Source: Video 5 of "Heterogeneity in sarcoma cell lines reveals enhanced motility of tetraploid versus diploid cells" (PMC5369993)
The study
The authors use cell lines derived from human soft tissue sarcomas that carry an expression signature rich in mitotic genes. They compare their cell cycle, mitosis and movement with those of normal human IMR90 fibroblasts.

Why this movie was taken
It is one of three matching films (IMR90, MFH152, MFH137) used to time the cell cycle and mitosis. This one most likely shows untreated, parental MFH137 cells; the clock fits MFH137 or MFH152, whose films have the same length, but not IMR90. Cells sit on a fibronectin-coated disc (CYTOO Arena) that confines them. Single panel, transmitted light, 20x lens, no fluorescent marker. The printed clock runs from 0 to 4176 min. The legend gives 8 min between images, but many frames seem to be duplicates, so the real step may be about 16 min. No scale bar. The authors time mitosis from cell rounding to the start of re-spreading, and the cycle from one rounding to the next.

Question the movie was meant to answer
When does each cell divide, how long does each mitosis last, and how much do cells differ?

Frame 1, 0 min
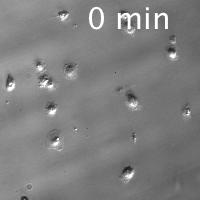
These are cells of a human soft tissue sarcoma line, probably MFH137, settling on fibronectin. Sarcoma cells of this kind are mesenchymal: in interphase their integrins normally grip fibronectin, and actin-driven protrusion spreads and moves them. From work in other cultured cells, entry into mitosis reverses this: Cdk1 activity dismantles most focal adhesions, while a contractile actomyosin cortex and rising internal pressure round the cell up, giving the spindle room. After anaphase and cytokinesis the daughters re-spread. Rounding and re-spreading can therefore time mitosis without a label, and the film asks how long that takes, how often it recurs and how much cells vary in a line with a mitosis-rich expression signature.

At present the cells are sparse, about a dozen, and nearly all are compact and thick, bending light strongly enough to look shadowed on one side. So many rounded cells at once are unlikely to be all mitotic; probably they were plated recently and have not yet spread. A few may have begun: one in the lower left has a thin, flat fringe around its body, and the leftmost cell tapers to a point. The touching cells in the upper-left cluster could be sisters or chance neighbours. Shape alone cannot yet identify a dividing cell.

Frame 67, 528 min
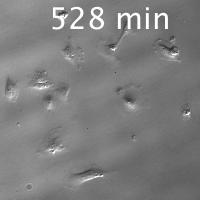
The cells have moved from attachment to spreading and crawling, which supports the earlier reading that the initial roundness came from recent plating rather than mitosis. Integrin engagement with fibronectin probably triggers Rac- and Arp2/3-driven lamellipodia, and the cells thin enough to lose their strong shadowing.

The pace varies. Cells of the upper-left group flatten within about three hours, then elongate and shift relative to one another. The lowest cell stays compact past 264 min, but by 352 min it has polarised, and it moves left with a broad, thin front. The top-centre cell now trails a long, thin tail, probably held by rear adhesions that actomyosin has yet to release. The central cell extends a wide fringe around a still-thick body. The small cell at the right never spreads and may be damaged or dying.

No spread cell clearly rounds up and yields two daughters, although a brief mitosis could be missed. Migration and overlap make cell identities in the upper-left group uncertain.

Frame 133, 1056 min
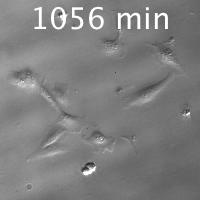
The population has now entered mitosis, giving the first two convincing divisions. The lower-left cell is spread until 664 min, fully round by 672 and smooth for about 40 min, then two-lobed at 712. Both daughters are flattening by about 728 min, so rounding to re-spreading took only about 50 min. The daughters then elongate, their ends still close together. The lowest cell, a crawling spindle shape until about 952 min, is compact by 968 and two-lobed from about 1016. That is probably an actomyosin ring, positioned by the anaphase spindle, driving cytokinesis. It has stayed rounded for at least 88 min, already longer than the first cell, and neither daughter has re-spread, so its mitosis is not over.

The other cells remain in interphase and mostly motile. The upper-left fan-shaped cell crosses to the centre, meets the central cell near 880 min, then turns down and away, possibly through contact inhibition of locomotion. It now has a ruffled front. The central cell flattens into a long spindle. The small right-hand cell still has not spread.

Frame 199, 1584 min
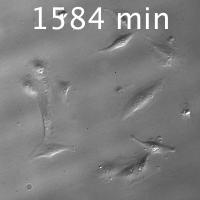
One cell completes division and a second attempts it, so mitoses here are staggered rather than synchronous. The lowest cell draws its lobes together near 1064 min, then re-spreads from about 1080, so rounding to re-spreading took about 110 min, twice as long as the first cell. By 1232 min its daughters are drawn apart but joined by a narrow waist, probably an intercellular bridge awaiting abscission, and by 1400 they show as two bodies.

The central spindle-shaped cell collapses by about 1136 min and is pinched into two lobes from about 1208 to 1256. The waist then fills in, and from about 1264 min it flattens as one broad cell and keeps a single outline. That makes furrow regression, leaving a binucleate cell, the likelier reading. A lengthwise ridge near 1400 min still allows two daughters side by side, and without a nuclear marker this remains open.

Elsewhere, a slender cell migrates toward the ruffled cell and meets it near 1320 min; crowding with the new daughters then blurs identities. A long, thin process from the upper-left group reaches the lower-left cells. One of the two daughters there loses its own outline along it by about 1530 min, while the other stays in place as a spindle. The small right-hand cell remains unspread.

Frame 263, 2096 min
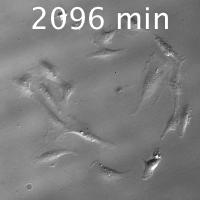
Three more mitoses run at staggered times and at different speeds. The ruffled lower-right cell is round by 1600 min, lobed at about 1680 and re-spreading by 1704, and two cells lie side by side at 1728: about 104 min from rounding. The top-centre cell is round by 1656 min, two-lobed at 1696 and re-spreading by 1712 into two connected cells, only about 55 min. The upper-right cell, flat and ruffled until 1832 min, is round at 1840, two-lobed by 1896 and two flattening cells at 1904, about 60 min; its upper daughter contracts again briefly near 1936. The steps look alike, so the twofold spread probably lies mainly before the furrow, in the time taken to build and check the spindle.

The top-centre daughters draw apart on a strand, probably a late intercellular bridge or retraction fibre, and now look separate.

Other cells migrate. One leaves the bottom group and meets the upper-left cell's long process. The unspread right-hand body is reached by the crawling lower-right cells near 1770 min; a similar body later travels with one of them, fitting dead material being carried along.

The central cell still looks single, so side-by-side daughters are less likely and furrow regression remains possible.

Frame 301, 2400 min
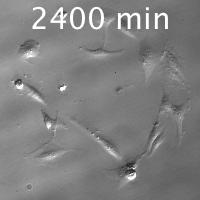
The population stays asynchronous, with one possible division and several new mitotic candidates. Beside the right-hand spindle cell, a neighbour is round by 2120 min and looks briefly lobed near 2184, about 64 min later. It then stays compact, shifts along the spindle cell, and flattens into a thin, ragged shape from about 2256. Re-formed integrin adhesions would explain the flattening. Contact hides any second daughter, so a slow division and a failed one are both possible; the compact phase lasted about 135 min.

The lower-right cell spreads into a spindle, then rounds by 2328 min and remains round, without a furrow. The leftmost cell retracts its flat edges and is round by about 2376. A triangular cell nearby retracts its arms into a small, bright body by about 2368 min. It ends much smaller than a mitotic cell, which favours detachment or death. The uppermost left cell instead leaves its group, contracts and re-spreads: motility rather than division.

The top-centre sisters, which I thought separate, show a strand again by 2200 min, either a persistent bridge or a renewed contact.

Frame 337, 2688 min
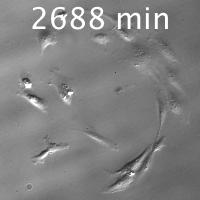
Four mitoses end close together, three of them with clear furrows on the left side. The lower-right cell, round since 2328 min, becomes lobed at 2440 and flattens from about 2472, roughly 145 min after rounding, the slowest division so far. It ends among several parallel spindle cells. The triangular cell low on the left is round by 2416 min, two separate lobes by 2472 and two spreading cells by 2488, about 70 min. The upper spindle rounds at 2568, is lobed at 2624 and flattens from 2640, about 72 min; its second daughter is not yet distinct. The lower-left cell is round by about 2612 min, two-lobed by 2656 and re-spreading by 2680, about 65 min.

That lower-left cell has kept its place since it was born in the first division, which began at 672 min. Rounding to rounding is therefore about 1940 min, or 32 h, one full cycle.

The leftmost rounded cell turns ragged as its spindle neighbour lets go, then rounds again. It has not re-spread for over 300 min, suggesting mitotic arrest or death. The small bright body is likewise unspread and now travels with a crawling cell, favouring death over mitosis. The top-centre strand is gone as its lower cell withdraws. Right-hand cells align in an arc, probably guided by the adhesive disc's edge.

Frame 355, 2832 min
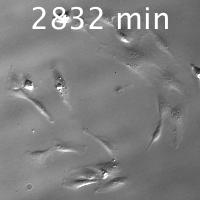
Migration and re-spreading dominate this interval, and no new cell enters mitosis convincingly. The left-hand cell below the rounded body thins from a thick wedge into a long spindle, and a flat fringe spreads to its left by about 2816 min. That fringe could be its sister or its own front. At lower left, the two products of the latest division lengthen end to end, still meeting at a bend, so their bridge may not yet be cut.

At lower right, the parallel cells separate. Most crawl toward the bottom centre, while one stays linked by a strand at 2760 min and is free by 2784, probably once rear adhesions or cell contacts gave way.

The upper-left cell withdraws its spread edge after 2784 min, and a thick, bright body appears just above by 2808. This is a mitotic candidate, although contraction beside the older bright body is possible.

The leftmost cell has now stayed compact for about 450 min, favouring arrest or death over normal mitosis. The small bright body still rides on its elongating carrier cell. A thick cell enters at the right edge.

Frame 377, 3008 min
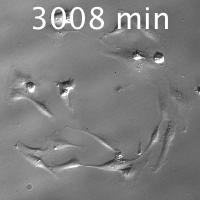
Mitosis has returned, now in the carrier cell at centre left. Its tail shortens, probably as it releases its fibronectin adhesions. It is round by 2896 min, elongated and lumpy from 2952, and puts out short arms from about 2984. That sequence fits cortical rounding, cytokinesis and early re-spreading, with about 56 min to the shape change and about 90 to re-spreading, but the carried dead body could mimic a second lobe, so two daughters remain unproven.

A cell entering from the right edge rounds by 2952 min and is still round, a fresh mitotic candidate. Beside it, a thick cell from the top gathers by 2864 min into a compact, pointed body lying on a large flat cell. It has stayed so for about 145 min without a furrow; it is never smoothly round, so contraction or sickness is as likely as mitosis. The leftmost cell, compact for about 630 min, is far outside the range of the divisions, strengthening arrest or death.

The lower-left pair now reads as two separate cells, completing the division that began with rounding near 2612 min. The bottom cluster has crawled into an end-to-end chain, probably following the adhesive disc's edge. At the top, a strand between two cells thins and is gone by 3008.

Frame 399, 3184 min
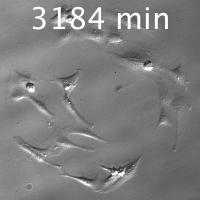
Mitosis reaches a convincing end in the upper-right candidate that was round at 3008 min. It is two-lobed by 3024 to 3040 min, consistent with furrow ingression, begins to re-spread at 3048, and becomes two separating cells by 3096. Rounded since 2952 min, it took about 70 min to cleave and about 96 min to re-spread, within the range of the earlier divisions. The compact body beside it stays unspread on the large flat cell.

The carrier cell now looks like a triangular cell above and a spindle below, joined by a narrow waist. This strengthens the case for two daughters, probably still bridged, although the carried body obscures the junction.

At the bottom, the chain breaks by 3064 min as cells crawl apart. One cell pulls in its tail and is compact only from about 3136 to 3152 min, leaving a beaded, retraction-fibre-like strand. By 3184 it is ragged, with new arms. That compact phase is far shorter than the cleared divisions, so contraction is likelier than mitosis.

The leftmost cell, compact for about 800 min, still does not re-spread.

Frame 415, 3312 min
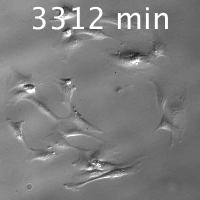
The main event is that the leftmost cell, round for about 850 min, begins to change shape. It is wedge-like by 3272 min and now elongated with a fringe, as if re-forming fibronectin adhesions. That weakens my reading of death. A long mitotic arrest ending in slippage (exit without division) would fit, since no second daughter is visible, but a neighbour could be deforming a dead body.

In the upper right, the compact body that has lain on the large flat cell since about 2864 min flattens from 3224 and is lost into its outline, leaving one thick cell. Re-spreading or engulfment are both possible, and no furrow appears.

The carrier pair pulls apart, its waist stretching into a thin sheet as the upper cell withdraws its arms. The long lower-left spindle resolves into two bodies joined by a thin strand, with no rounding first, so this is probably migration drawing older daughters or neighbours apart. The ragged bottom cell flattens among its crawling neighbours without a clear gain in number.

A bright body among the top cells at 3312 min is a new but uncertain mitotic candidate.

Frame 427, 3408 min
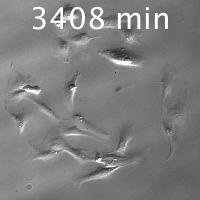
Interphase migration dominates, and no new cell convincingly rounds up. The carrier pair is almost parted: the upper cell gathers its sheet into a compact body, sends a process away from its partner from about 3360 min, and draws the link down to a fine tail. Two separately polarised cells strengthen the case for completed division, with the carried body still riding on the upper one.

Several other contacts give way, probably as actomyosin pulls rear adhesions free. The lower-left strand is gone by 3376 min, the small upper-right cell leaves its large neighbour, and two right-hand cells draw apart along a thin strand. At the bottom, a fan-shaped cell emerges from the crowd by 3376 min. It could be a daughter of the cell round at 3152 min or a hidden neighbour.

The leftmost cell becomes longer and lobed. Slippage, very late cytokinesis or deformation by the flat cell beneath all remain possible.

The bright top body merely shifts toward the uppermost cell, unspread, which weakens it as a mitotic candidate.

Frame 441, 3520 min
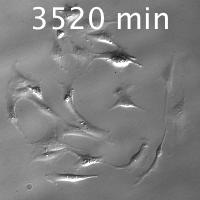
The large upper-right cell is now the strongest mitotic candidate. It stays a long, thick spindle until about 3480 min, then gathers its body toward the middle by 3504 and is more compact at 3520, with thin arms at both ends. Cortical actomyosin contracting as adhesions dissolve would explain this, the arms becoming retraction fibres, but it is not fully round and simple contraction remains possible.

Elsewhere, motility dominates. The fan-shaped cell crawls out of the bottom crowd, trailing a long tail until about 3464 min. Once the tail is released, it broadens into a crescent-fronted cell in the open centre, consistent with rear adhesions having restrained it. Two bottom cells also part along a thinning strand, while the right-hand pair draw farther apart without losing theirs.

The carrier pair, which I called almost parted, joins again through a thicker process by 3480 min, so their separation is not final. The leftmost body shortens against its flat neighbour and remains unresolved. The bright top body stays compact and unspread, favouring dead material.

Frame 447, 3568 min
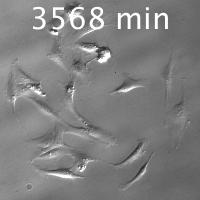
The large upper-right cell has now rounded up, greatly strengthening the case for mitotic entry. Both arms shorten by 3528 min, and by 3544 min its body is round and thick, with one thin strand still reaching a flat neighbour. That strand is probably a retraction fibre left as focal adhesions came apart under a contracting cortex; it kinks by 3560 min, perhaps because the neighbour pulls on it. At 3568 min the outline is slightly lumpy, but no furrow is clear, so the cell has been round for only about 24 to 32 min.

The right-hand strand is lost by 3536 min, and the lower cell draws in its freed end and crawls away. The open-centre cell moves upward, so the crescent edge I called its front is probably its rear. The leftmost body retracts its lower arm toward its flat neighbour, still unresolved. A bottom cell contracts into a ragged, lobed body from 3544 min, which could be early mitosis or simple contraction.

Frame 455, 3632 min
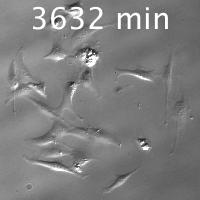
The lower-right cell now gives one of the clearest mitoses of the film. It is still a spindle at 3576 min, fully round by 3592 and smooth until 3624, then two-lobed at 3632. Cortical tension would explain the swift rounding, and the late constriction fits anaphase and furrowing by an actomyosin ring. It has been round for at least 40 min, and with no re-spreading yet its mitosis is not over.

The upper-right candidate probably reaches cytokinesis too. Its strand to the flat neighbour is gone by 3600 min, a dark cleft crosses the body by 3608, and at 3616 two parallel ridges lie side by side, about 70 min after rounding. Its rounded body is about 1.4 times as wide as those of the other mitotic cells, so it is probably an unusually large cell, perhaps polyploid, or one that took in the body lost into it near 3224. The slender cell touching it shortens against it, leaving one large, knobbly outline at 3632, so overlap or blebbing could still mimic the cleft.

The open-centre cell swings around and crawls right, leaving a small flat patch behind, probably a torn-off tail. The carrier cell's lower process now ends short of its partner. The ragged bottom cell remains lobed, without clear daughters.

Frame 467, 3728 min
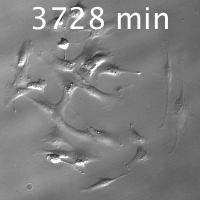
Mitosis finishes in the lower-right cell and two more cells contract. The two-lobed lower-right cell begins to flatten by 3664 min, draws out with a narrow waist by 3696, and is two spread cells by 3712, so cytokinesis succeeded and the daughters have probably rebuilt fibronectin adhesions. Rounding to re-spreading took about 75 min.

The upper-right candidate also re-spreads, flattening on one side from about 3672 min and clearly by 3688. Its rounded phase, about 130 min, was nearly twice as long, an example of cell-to-cell variation. Parallel thick ridges and thinner granular cells now lie there, but the neighbours that touched it make two daughters only probable.

The triangular cell to its left retracts its arms and is compact by 3712 min, leaving thin strands, probably retraction fibres. The long lower-left spindle collapses within 8 min, between 3720 and 3728, into a thick body beside a shorter neighbour. Both may be entering mitosis. The slender right-hand cell crawls leftward and begins pulling in its released tail.

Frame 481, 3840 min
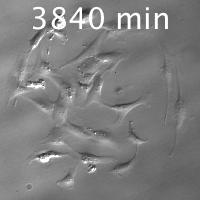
Re-spreading and contraction leave the latest candidates unresolved. The compact triangular cell at upper left is still round at 3744 min, lobed at 3768 and drawn into an uneven column by 3784. That fits furrowing after about 32 to 56 min, but its lower part then dwindles to fragments while a bright body and short arms remain above. Retraction or fragmentation therefore competes with division, and two daughters are unproven.

The lower-left cell that collapsed by 3728 min stays thick, at first nearly round and then with short arms from about 3790, without a clear furrow. At over 110 min this is a slow candidate, and the neighbour pressed against it hides its outline. The lowest spindle, a separate cell, is compact from about 3784 to 3808 min, then flattens as one triangular cell. So short a phase without a furrow points to contraction and turning.

The ragged bottom cell, contracted since 3544 min, now resembles a flat spread cell with a small bright body alongside; slow division is possible, but the body may be dead material.

The lower-right daughters remain joined by a thin strand, a late bridge or retraction fibre. The slender right-hand cell recovers its tail and turns downward, while the central spindle releases its rear and crawls right.

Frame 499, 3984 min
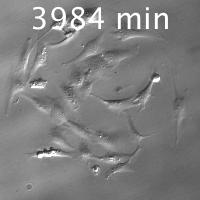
A right-hand cell has become a fresh, strong mitotic candidate. The inner spindle of the arc-shaped pair is still stretched out at 3920 min, but by 3928 it is gone and a small, thick round body sits at its place. Loss of focal adhesions under a tightening actomyosin cortex would explain such rapid collapse. It stays round at 3984 min, so about 56 to 64 min so far, without a furrow. It drifts slightly inward, probably tugged by the process of the central cell touching it.

At upper left, the beaded strand hanging from the compact cell disappears after 3864 min. The cell itself spreads a thin fan and stretches into an arc, while the granular cell beneath becomes a spindle. That granular cell already lay under the strand before the column formed, so it is probably a neighbour, and a second daughter is now less likely than retraction of a single cell.

The thick lower-left cell keeps its shape until about 3960 min, then grows knobbly by 3984, which could be a late furrow or blebbing.

A cell leaves the granular central group and crawls end to end with the central spindle. The triangular bottom cell crawls up into its neighbours, confirming motility rather than mitosis.

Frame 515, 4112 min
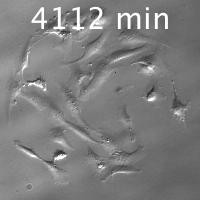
The right-hand mitotic candidate leaves its round state without yielding two clear daughters. It is round until 3992 min, about 64 min in all, then elongates with a ragged fringe at 4000 and looks two-lobed at 4016. Instead of separating, it re-gathers by 4024, stays lumpy while drifting upward, and spreads a thin fan at 4112 min. Timing and the brief lobing fit anaphase followed by failed cytokinesis; a contracted single cell is the alternative.

The central spindle has lost contact with it by 4008 min. Between 4104 and 4112 min it collapses into a compact, still pointed body, making it a fresh candidate in which cortical actomyosin may be pulling in loosening adhesions. The right-edge cell also withdraws its lower arm and thickens, but stays ragged.

At lower left, the thick, knobbly body stretches from about 4000 min and by 4088 resolves into three parts: a slender cell to the left, a fan-shaped part at its end, and a thicker cell that is compact again at 4112. The first two could be daughters of the cell that collapsed at 3728 min, and the third the neighbour pressed against it. That would be a very slow division, so overlapping neighbours simply parting remains possible.

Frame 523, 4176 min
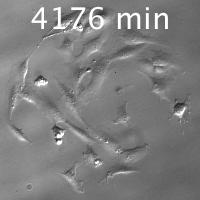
The film ends with cells still rounding, so some mitoses cannot be timed. At lower left, the compact cell becomes round from about 4120 min and smoothly so by 4136, as the slender cell and the fan-shaped one beside it part by 4128, confirming that they are separate cells. By 4168 min the rounded cell appears lobed, but the flat cell above contracts onto it at the same time. Furrowing, or a neighbour thickening against a dying cell, would look alike, and two daughters are unproven.

The central spindle's collapse was brief. It puts out arms again by 4136 to 4144 min and ends flat, without a second daughter, so it was contraction rather than mitosis. The cell above it also flattens within a single outline, with a doubled ridge that could mark two nuclei.

The right-edge cell gathers into a thick body by 4176 min, with fine strands around it, probably retraction fibres left as adhesions dissolve. The ragged upper-left cell is compact by about 4152 min, though still knobbly. Both are mitotic candidates without a visible furrow.

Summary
These sarcoma cells, very probably MFH137, alternate between fibronectin-gripping, crawling interphase and rounded mitosis. Adhesion disassembly and a tightening actomyosin cortex probably drive the rounding; this is inferred, as no molecule is labelled. About a dozen cells start compact, probably from recent plating, and most spread and crawl by 528 min. The first division is at lower left, round at 672 min and two flattening daughters by 728. Others follow asynchronously: the lowest cell (round from 968), lower-right (1600), top-centre (1656), upper-right (1840), a second lower-right cell (2328), the triangular cell and the lower-left cell on the left side (2416 and about 2612), an upper-right cell that had entered from the edge (2952) and a late lower-right cell (about 3588). Several more are probable. Between divisions cells polarise, drag tails, pull contacts apart and increasingly curve around the periphery, probably guided by the disc's edge. The culture is clearly denser at 4176 min, through division and some entry from the edge, with several compact cells unresolved.

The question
The movie answers much of this. Mitoses are staggered from about 670 min onward. From rounding to the start of re-spreading, the fast ones take about 50 to 60 min (first lower-left, top-centre, 1840 upper-right), several take 65 to 110 (triangular, later lower-left, late lower-right, 2952 upper-right, 1600 lower-right, lowest), and the slow ones about 130 to 145 (2328 lower-right and, if it divided, the large upper-right cell from 3544). Duration therefore varies nearly threefold. Much of the spread lies before the furrow, which appears about 40 min after rounding in the fastest cells and about 110 in the slowest. Cycle length is given clearly by one cell only: a daughter of the first division keeps its place at lower left and rounds again near 2612 min, about 1940 min (32 h) after its mother rounded at 672. One cell says nothing about how much cycle length varies; crowding broke most other lineages.

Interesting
First, the central cell pinched into two lobes at 1208 to 1256 min, then refilled its waist and stayed single. Furrow regression could leave a tetraploid cell. A flat cell that I can follow with some doubt through crowding becomes the large upper-right cell, which rounds at 3544 min about 1.4 times as wide as other mitotic cells and stays round for about 130 min. If it is the same cell, a failed division was followed about 40 h later by a large, slow mitosis. Confidence is moderate for the regression and low to moderate for the link, since a compact body also merged with that cell near 3224. Membrane and nuclear markers would settle it.

Second, the leftmost cell is round by about 2376 min and elongated at 3312, with no clear second daughter. Mitotic arrest followed by slippage would fit, but so would a dead body deformed by its flat neighbour. Confidence is low. Labelled histone and cyclin B1, with a death dye, would separate these.

Third, not every rounding is a division. The lowest spindle (near 3800 min), a bottom cell (3136 to 3152) and the central spindle (4112) were compact for under about 30 min and re-spread as one, so contraction could bias timing by rounding. The right-hand cell (3928 to 3992) is different: it was round for about as long as a real mitosis, was briefly two-lobed at 4016, then spread within one outline, so a second failed cytokinesis is possible. A histone marker would show whether chromosomes condense and separate; mild ROCK inhibition would test contractility.

